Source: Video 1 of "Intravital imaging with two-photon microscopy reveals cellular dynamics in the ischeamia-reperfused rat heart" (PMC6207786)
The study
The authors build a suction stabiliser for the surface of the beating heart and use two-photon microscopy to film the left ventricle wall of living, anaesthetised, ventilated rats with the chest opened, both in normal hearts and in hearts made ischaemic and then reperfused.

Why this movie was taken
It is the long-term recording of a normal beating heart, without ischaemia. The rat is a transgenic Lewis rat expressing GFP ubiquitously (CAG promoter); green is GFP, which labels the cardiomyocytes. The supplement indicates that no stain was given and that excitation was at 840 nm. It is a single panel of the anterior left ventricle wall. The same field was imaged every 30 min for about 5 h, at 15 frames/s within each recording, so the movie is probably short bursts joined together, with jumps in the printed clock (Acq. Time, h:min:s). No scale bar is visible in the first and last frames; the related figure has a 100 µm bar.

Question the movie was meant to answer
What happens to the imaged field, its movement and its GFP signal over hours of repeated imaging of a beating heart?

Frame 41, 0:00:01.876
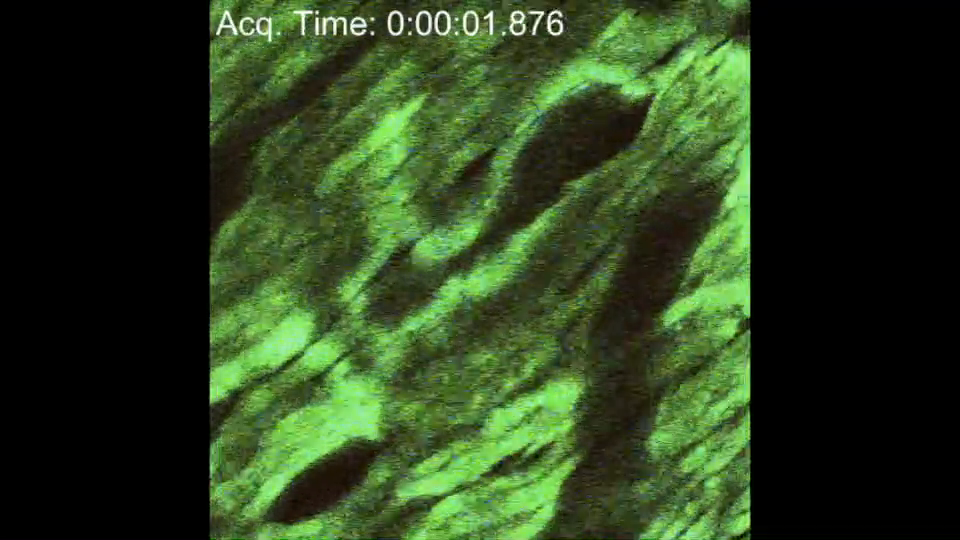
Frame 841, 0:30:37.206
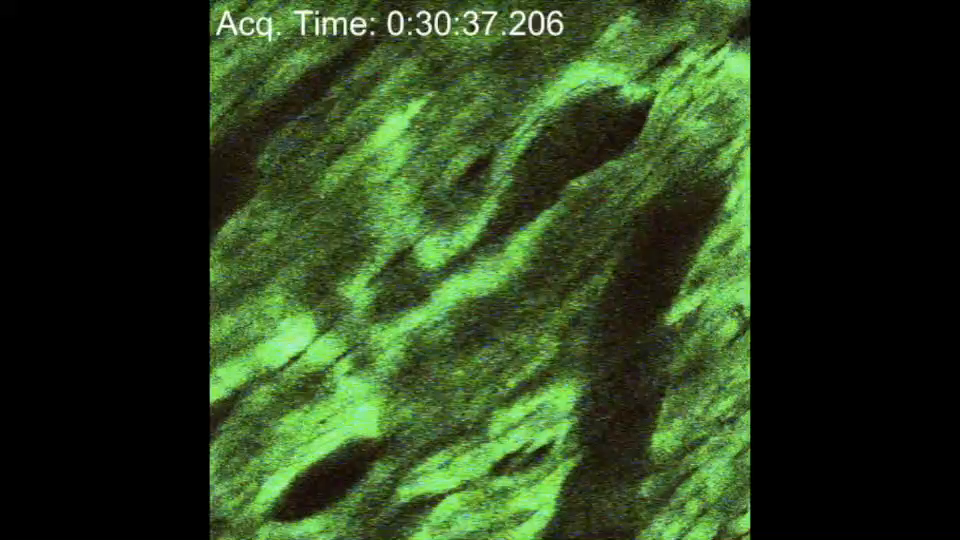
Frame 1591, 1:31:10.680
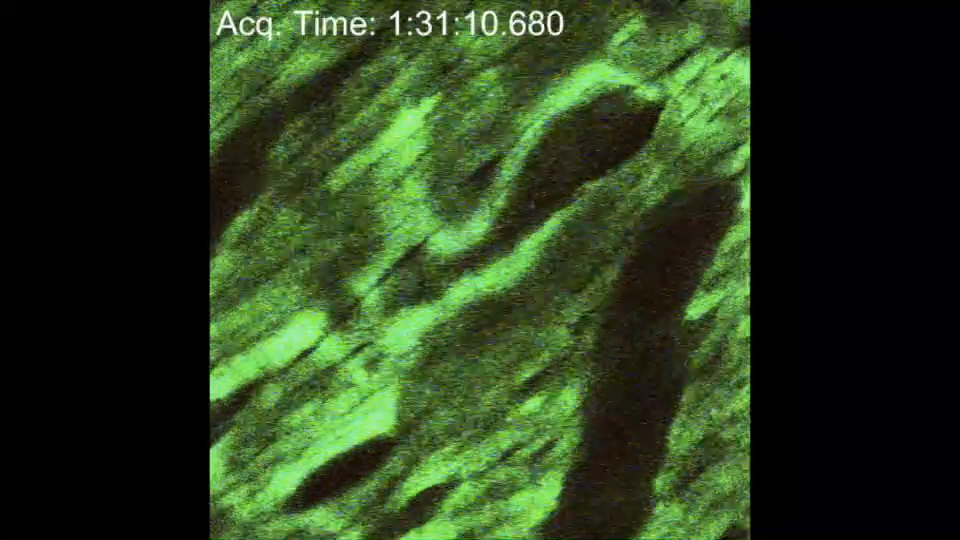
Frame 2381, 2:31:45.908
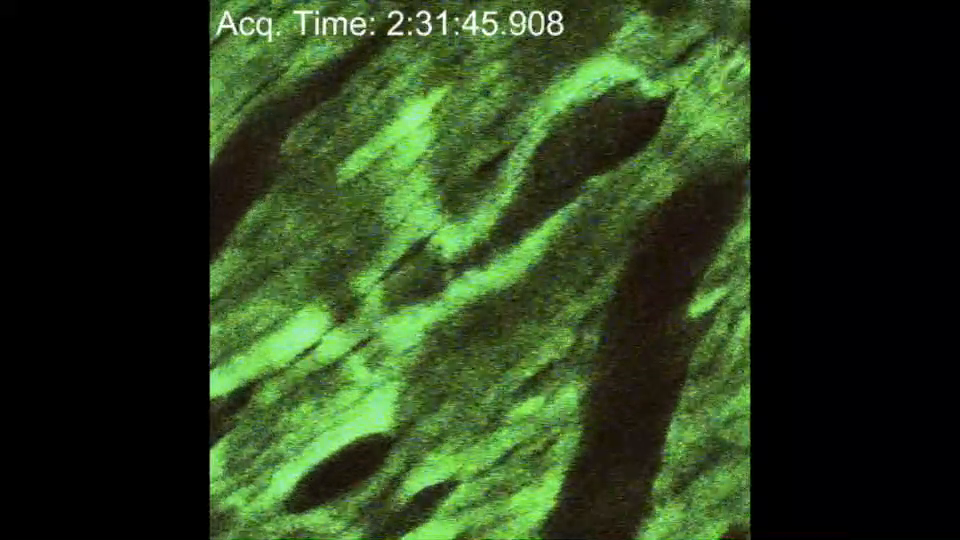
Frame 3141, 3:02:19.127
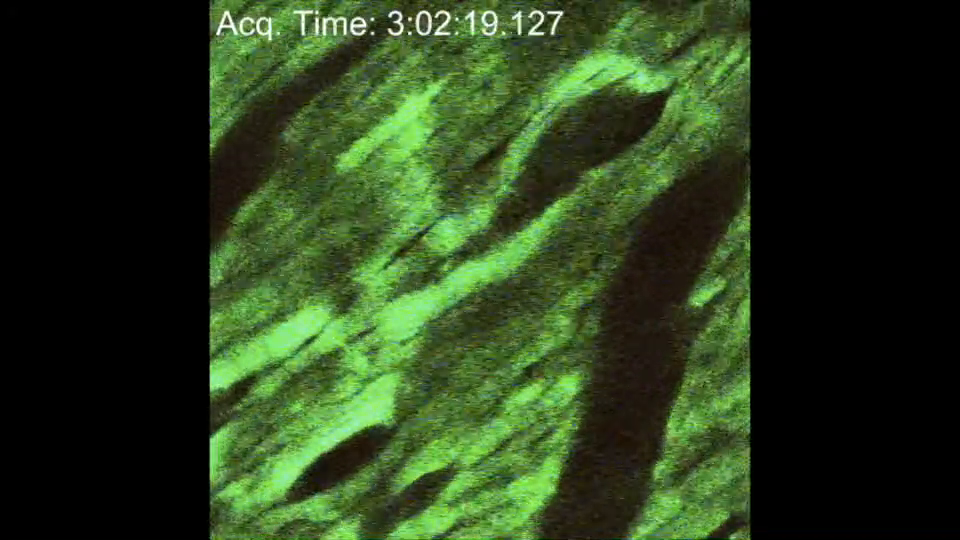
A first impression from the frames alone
The two-position rhythm slows and speeds up in order, possibly a strobed record of heart-rate drift. Seen: the kymograph shows rapid stripes at the start, an almost stripe-free interval around 0:30-1:00, then long two-state bars around 1:31 that shorten through 2:01 and become fine stripes by 2:31. Established: a periodic motion sampled near a multiple of its own period appears slow, and its apparent period changes strongly when the true rate changes slightly. Inference: distinct snapshots are only about 0.35 s apart, which could be close to two beats at a plausible anaesthetised rat rate. The ordered change could then report a small, slow drift in heart rate passing through a strobe lock. The flat dwells with abrupt switches could be a stretched view of the wall's two mechanical plateaus. A slow vasomotor or ventilatory rhythm is not excluded.

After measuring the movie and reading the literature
Slow rhythm is the heartbeat, undersampled
The slow two-position rhythm in the preview comes from keeping only every eighth video frame, but decoding it with the printed clock indicates that this one rat's heart slowed from about 168 to 136 beats per minute between one and three hours and then partly recovered.

The wall of this rat heart seems to flip slowly between two positions, with a rhythm that stalls in the first hour, reappears with long dwells at 1.5 h and quickens by 2.5 h. The pattern is real: tissue shifts and the kymograph line give the same apparent period in 7 of 7 bursts from 91 min (6.6 s down to 1.7 s at 182 min, then back to 2.3 s). But it is not a slow movement of the heart.

Two limits come first. No ECG, airway pressure or full-rate copy of this movie was available. And the first two bursts fit a doubled rate as well or slightly better.

The preview keeps every eighth file frame. The printed clock shows these are 5, 5 and 6 source frames apart, 0.350 s on average, close to one heartbeat, so each image catches nearly the same moment of the beat. The uneven spacing separates the true rate from its aliases. In 8 of 8 bursts from 61 min the best rate lies between 2.26 and 2.80 Hz. Injected rhythms were recovered 48 of 48 times, and real heart motion in Video 2, thinned the same way, 16 of 16 times, though only in 2 of 3 sections when cut to 20 images. The scan gives a second clue: lower rows are recorded later, and the y-motion fits best when that delay is exactly one frame time (0.75 in x); slow and faster alternatives then fit badly. Sorted by beat phase, each burst falls onto one loop with a long flat stretch, so the two positions are most simply resting and contracted wall (the naming is inference).

The first reader's main idea is supported, with corrections. Sampling is near one beat, not two; the strobe belongs to this decode; the early rapid stripes come from the 5-5-6 spacing. What remains is a fall from 168 beats per minute at 1 h to 136 at 3 h, then 146 at 4.5 h, in one animal.

Against a complete account, a residual of about 1-2 px stays in 7 of 7 late bursts at a fixed 1.87 or 0.98 Hz. It does not match the stated ventilator rate of 50/min and is unexplained. In the last burst, eight distinct images cannot tell sampling lock from a failing heart.

The paper reports no heart rate; its plots for this field are GFP intensities. Phase-sorted heart imaging and slow hearts in cooled isoflurane rats are known. The cause of this drift is untested. It is an ordinary drift seen through undersampling, useful mainly as a warning about thinned movies.

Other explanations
1) Real slow vasomotor rhythm of 2-7 s: loses in 7 of 7 bursts from 91 min and in the row-delay test; about 1%. 2) Ventilator as the main rhythm: Methods give 50/min; R2 at 0.83 Hz is 0.02-0.14 with two harmonics from 91 min, and a fixed rate would not drift; about 1%. High three-harmonic scores near 0.83 Hz (up to 0.82) arise where a multiple lands on the beat. BUT a smaller second component remains: after removing the beat, 7 of 7 bursts from 91 min keep a residual (about 1.1-1.75 px in y) that fits 1.87 or 0.98 Hz equally or nearly so (0.37-0.65), not 0.83 Hz (0.01-0.18). Its fixed rate would suit a ventilator near 59/min, or a sampling effect; unresolved. 3) A rate about 2.85 Hz higher (307-340/min, near two beats per image, the first reader's guess): equal or slightly better at 0-30 min, worse in 8 of 8 bursts from 61 min and on row delay; about 2% for late bursts, perhaps 15% for the first two. 4) Folding by the 15 frames/s camera: needs over 12 Hz, not physiological. 5) Splices or drift: clock continuous within bursts apart from a repeated pair in the last. 6) Arrest in the last burst: not established; eight distinct images show a small three-image sawtooth, also expected at sampling lock.

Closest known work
Nearest: PMC6079295 (opened): two-photon imaging of beating mouse hearts at 30 frames/s; image segments get cardiac and respiratory phase from ECG and ventilator pressure, using per-line scan time; heart rate about 5 Hz and stable. Same: phase sorting and row timing. Differs: measured ECG, no drift, no aliasing. PMC4428079 (opened): review of gating; says heart-rate variability is difficult to track. PMC10717611 (opened): isoflurane rats fall from 382/min as body temperature drops, sinus rhythm kept; deliberate cooling, so only plausibility. PMC4363998, PMC4301083 (abstracts only): telemetry of rats under isoflurane. Left as new: only the unreported rate curve of this one recording.

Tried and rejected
Uniform-spacing treatment: rejected, spacing is 5-5-6. Within-burst rate change: about zero in 9 of 10 bursts, -0.002 Hz/s at 61 min. Half-rate fundamental: essentially no gain over the one-harmonic fit at 91-273 min. Phase slope by strip: y agreed at 121-273 min (0.86-1.20 against 0.93-1.07 rad) but not at 0-61 min (2.0-3.5); x did not agree overall, with the wrong sign in 3 bursts; replaced by the joint delay fit. Video 8: 5.7-5.9, 4.7 and 2.85-2.9 Hz tie; thinned sections matched the full-rate best in 1 of 2. Short thinned Video 2 sections: 2 of 3, with the slow alias close behind. Bootstrap errors under 0.004 Hz ignore alias choice. At 30 min the constant-rate fit is poor (R2 0.50).

